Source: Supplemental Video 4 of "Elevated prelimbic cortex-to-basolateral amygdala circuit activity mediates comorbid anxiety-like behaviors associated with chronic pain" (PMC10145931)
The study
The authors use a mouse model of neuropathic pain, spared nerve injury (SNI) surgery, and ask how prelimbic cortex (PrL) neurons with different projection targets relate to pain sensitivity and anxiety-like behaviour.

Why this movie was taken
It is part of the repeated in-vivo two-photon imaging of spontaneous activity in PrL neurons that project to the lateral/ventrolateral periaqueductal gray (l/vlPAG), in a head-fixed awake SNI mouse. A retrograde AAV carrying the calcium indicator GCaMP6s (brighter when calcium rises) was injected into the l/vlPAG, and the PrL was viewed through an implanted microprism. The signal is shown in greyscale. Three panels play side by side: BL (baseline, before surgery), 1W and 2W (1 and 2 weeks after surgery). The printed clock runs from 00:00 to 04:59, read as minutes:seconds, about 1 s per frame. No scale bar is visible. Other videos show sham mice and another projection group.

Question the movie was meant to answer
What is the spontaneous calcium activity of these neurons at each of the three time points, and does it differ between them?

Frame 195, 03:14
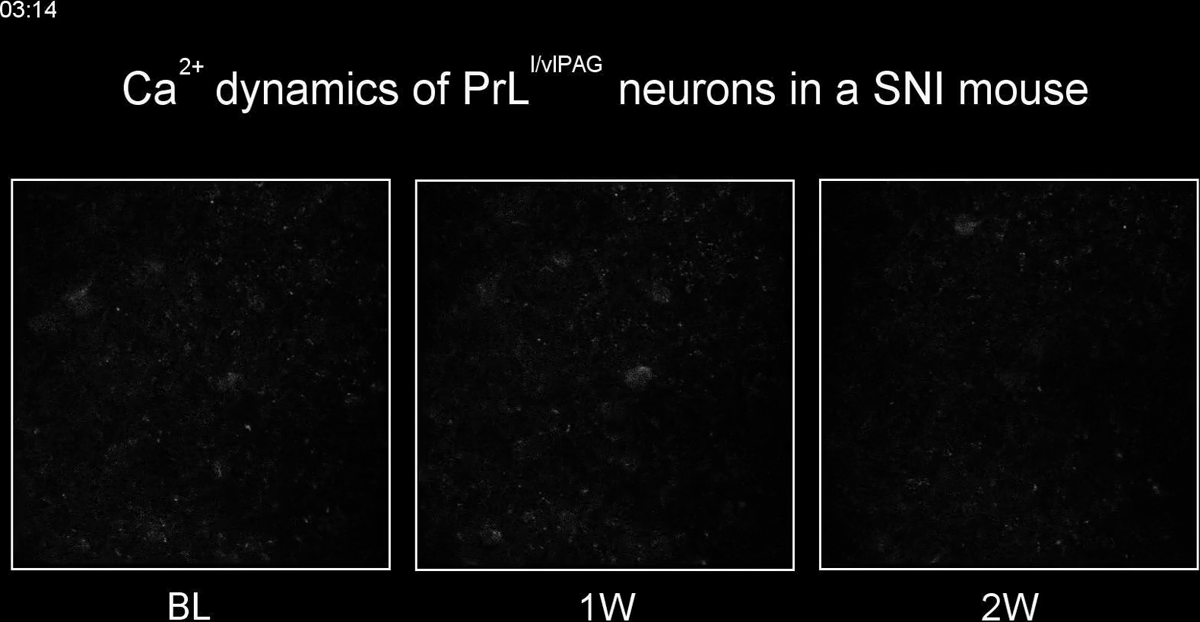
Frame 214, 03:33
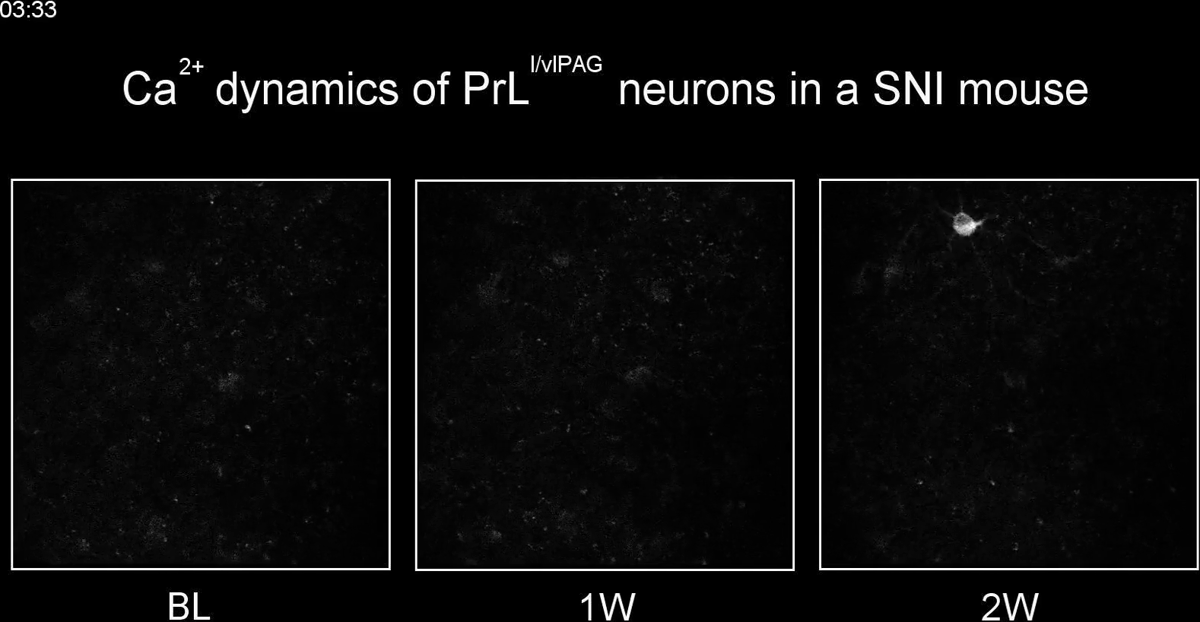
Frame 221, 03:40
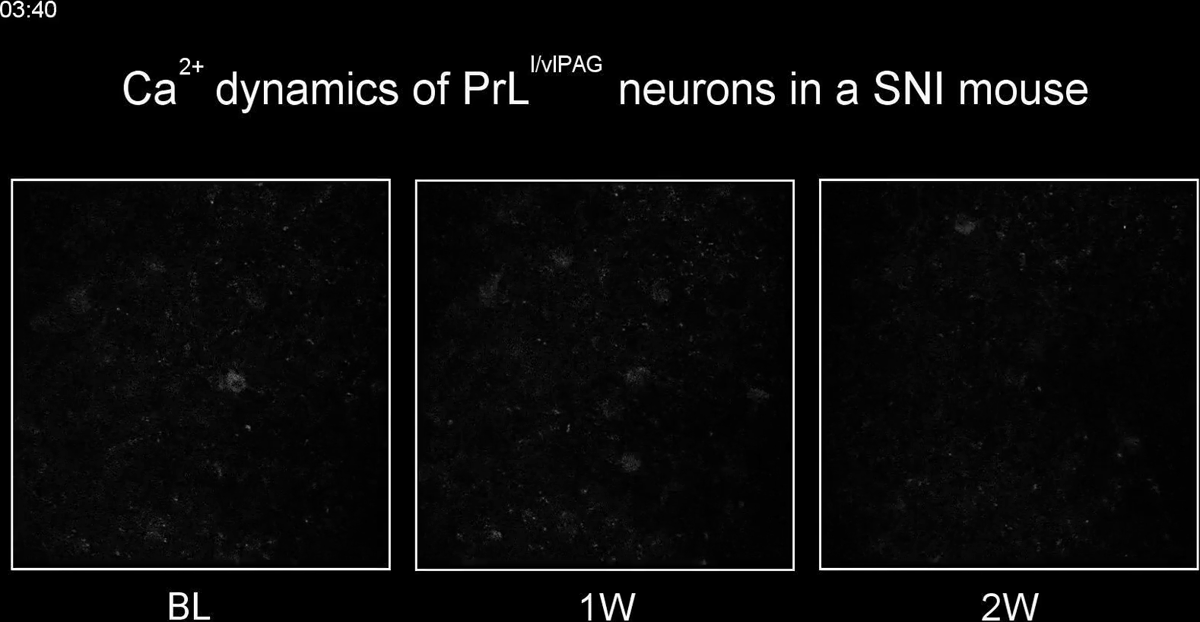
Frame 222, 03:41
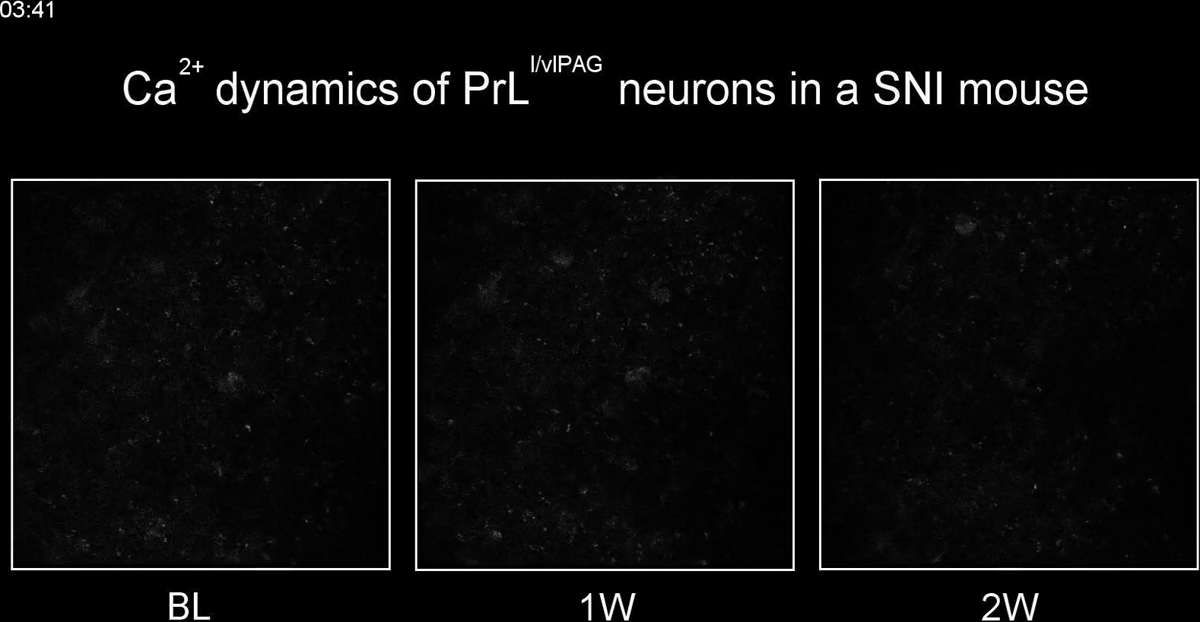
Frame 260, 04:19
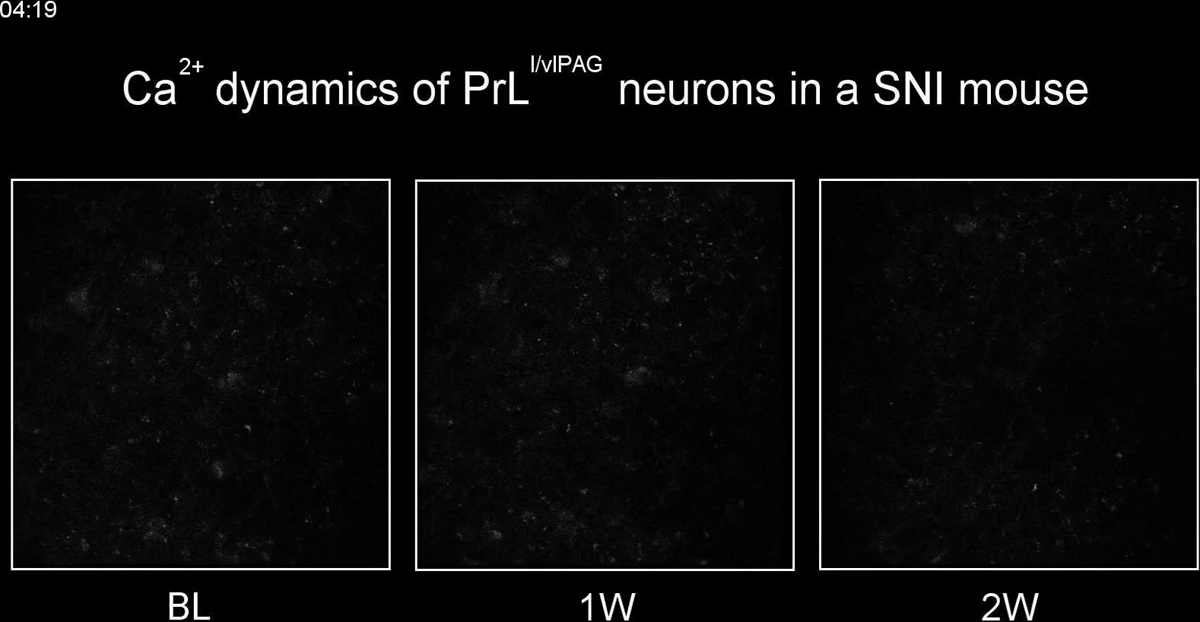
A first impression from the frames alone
The 2W excursion may reveal neurons that are out of focus rather than silent. Frames: when the tissue moves at 03:33–03:37, faint left somata and a second neuron to the right of the upper cell come into view, then go when landmarks return. Allowing for the tenth-of-a-field displacement of 2W, a left soma falls roughly where the very active BL upper-left neuron should be, and the second 2W neuron falls near the BL/1W upper-right-of-centre soma. Inference: some neurons that seem lost at 2W are probably still labelled, but lie above or below the usual 2W plane. This would directly weaken a reading of fewer active cells.

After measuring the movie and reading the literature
Some "lost" neurons may be out of focus
When the brain shifts in depth for about four seconds in the two-week recording, three neurons lying where earlier ones were seen light up, and the two-week view proves poorly matched to the earlier views, so this example movie cannot separate quiet neurons from neurons outside the plane.

The deciding test, a z-stack for each session, cannot be run, and one repeat test came out against the reading: a second, weaker 2W excursion reveals 0 of the 3 cells.

What is seen is clear. At 03:33 the bright landmarks of the 2W panel vanish without moving sideways, stay away for four frames, and return in place. The tissue most likely moved in depth. Two left somata and one right soma appear.

Are they earlier neurons? With the visible somata masked, BL and 1W both align to the 2W excursion with an 8-10% displacement. The far-left and right cells fall within about 6 pixels of earlier cells, the upper-left within 12. Identity is likely for two and plausible for the third. In all, 3 of 11 earlier cells, besides the top one, are revealed. This count beats random shifts, but for 1W quiet control frames give 3 of 11 as well, so only the BL comparison is specific.

Is the 2W plane different? Fine-landmark agreement is 0.29 for BL-1W, but 0.05-0.07 with 2W; the sham movie of the same projection stays at 0.34 or above when degraded to equal reliability. The SNI-BLA movie is intermediate, with 0.12 for 1W-2W, yet that group is reported as more active, so mismatch does not simply produce lower activity. With visible somata masked, frames 214-216 are the three best of 300 matches to 1W, although frame 217 is not (rank 111) and the fine match to BL is mixed.

Is focus the reason these cells appear? Only partly shown. The far-left and right cells also flash at frames 1-3, when landmarks are near normal, and the upper-left cell peaks at 218 when the plane has mostly returned. Firing and focus are mixed. Two prominent earlier cells never return, and the upper-left cell was already quiet at 1W. Real loss of activity can coexist.

Baseline has its own landmark-loss episodes (about 130-153 and 266-289), in which three extra somata brighten chiefly; counting them could inflate BL.

The paper relocates sites by vessels and prism outline, with no in-focus criterion in its imaging methods. Its result rests on 104 paired neurons in 5 mice with matched examples; this covers one field in one mouse and does not overturn it. Axial motion is a known hazard, as is session misalignment. What is left is a caution about one example movie.

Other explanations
1. Calcium firing alone makes A, B and D appear during a movement: about 0.30. For: top cell C flashes at once; B and D light at frames 1-3 in nearly the usual plane; A peaks at 218; a second excursion reveals 0 of 3. Against: landmarks are replaced in place and the masked background comes to match 1W better. A mixture of firing and focus is quite possible and is included in the main reading.
2. Other neurons lying there by chance: about 0.10. B and D lie within about 6 px, but A is 12 px off and the 1W count test is not specific.
3. Lateral motion: rejected, best shift 0,0.
4. True lower activity at 2W: not excluded and can coexist. A had 27 quiet events above 8 grey levels at BL, 1 at 1W, 0 at 2W, though 1W is better matched; D had 4, 13, 1.
5. Worse image quality or indicator loss: split-half 0.81 at 2W cannot alone give agreement of 0.05-0.07. Change of the tissue or landmarks between sessions is not excluded.
6. Compression or display: 9-14 near-duplicate frame pairs per panel, but the landmark loss is large, brief and reversible.

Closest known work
Nearest, PMC7318612 (opened): axial brain motion makes regions of interest go in and out of focus in awake two-photon imaging; most studies do not correct it because somata change little over a few microns. Same mechanism; it concerns synapses and within-session movement.
PMC8397766 (opened): chronic two-photon imaging in V1; names z-misalignment across sessions as an artefact and scores each cell's presence per session. Same concern, with a control not described here.
PMC12695024 (opened): manual x, y, z alignment to red-channel references across days.
PMC7438060 (opened): cross-session field alignment with few common neurons.
PMC7895525 and PMC7325111 (search abstracts only): independent work on reduced PrL-to-PAG function after nerve injury.
Left as new: only that this particular example movie shows the known problem.

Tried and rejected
Lateral motion. Low image quality as the sole cause of session mismatch. BL excursions reaching the 2W plane: they match 2W no better than steady BL. All missing cells returning: E and F do not. Constellation count as proof of identity: specific for BL (3 of 11 vs 1 of 11 in controls), not for 1W (3 of 11 in controls too). Repeat in the second 2W excursion: 0 of 3 cells. Event counts as a test of focus vs silence: not decisive. Z-stack comparison: cannot be run.

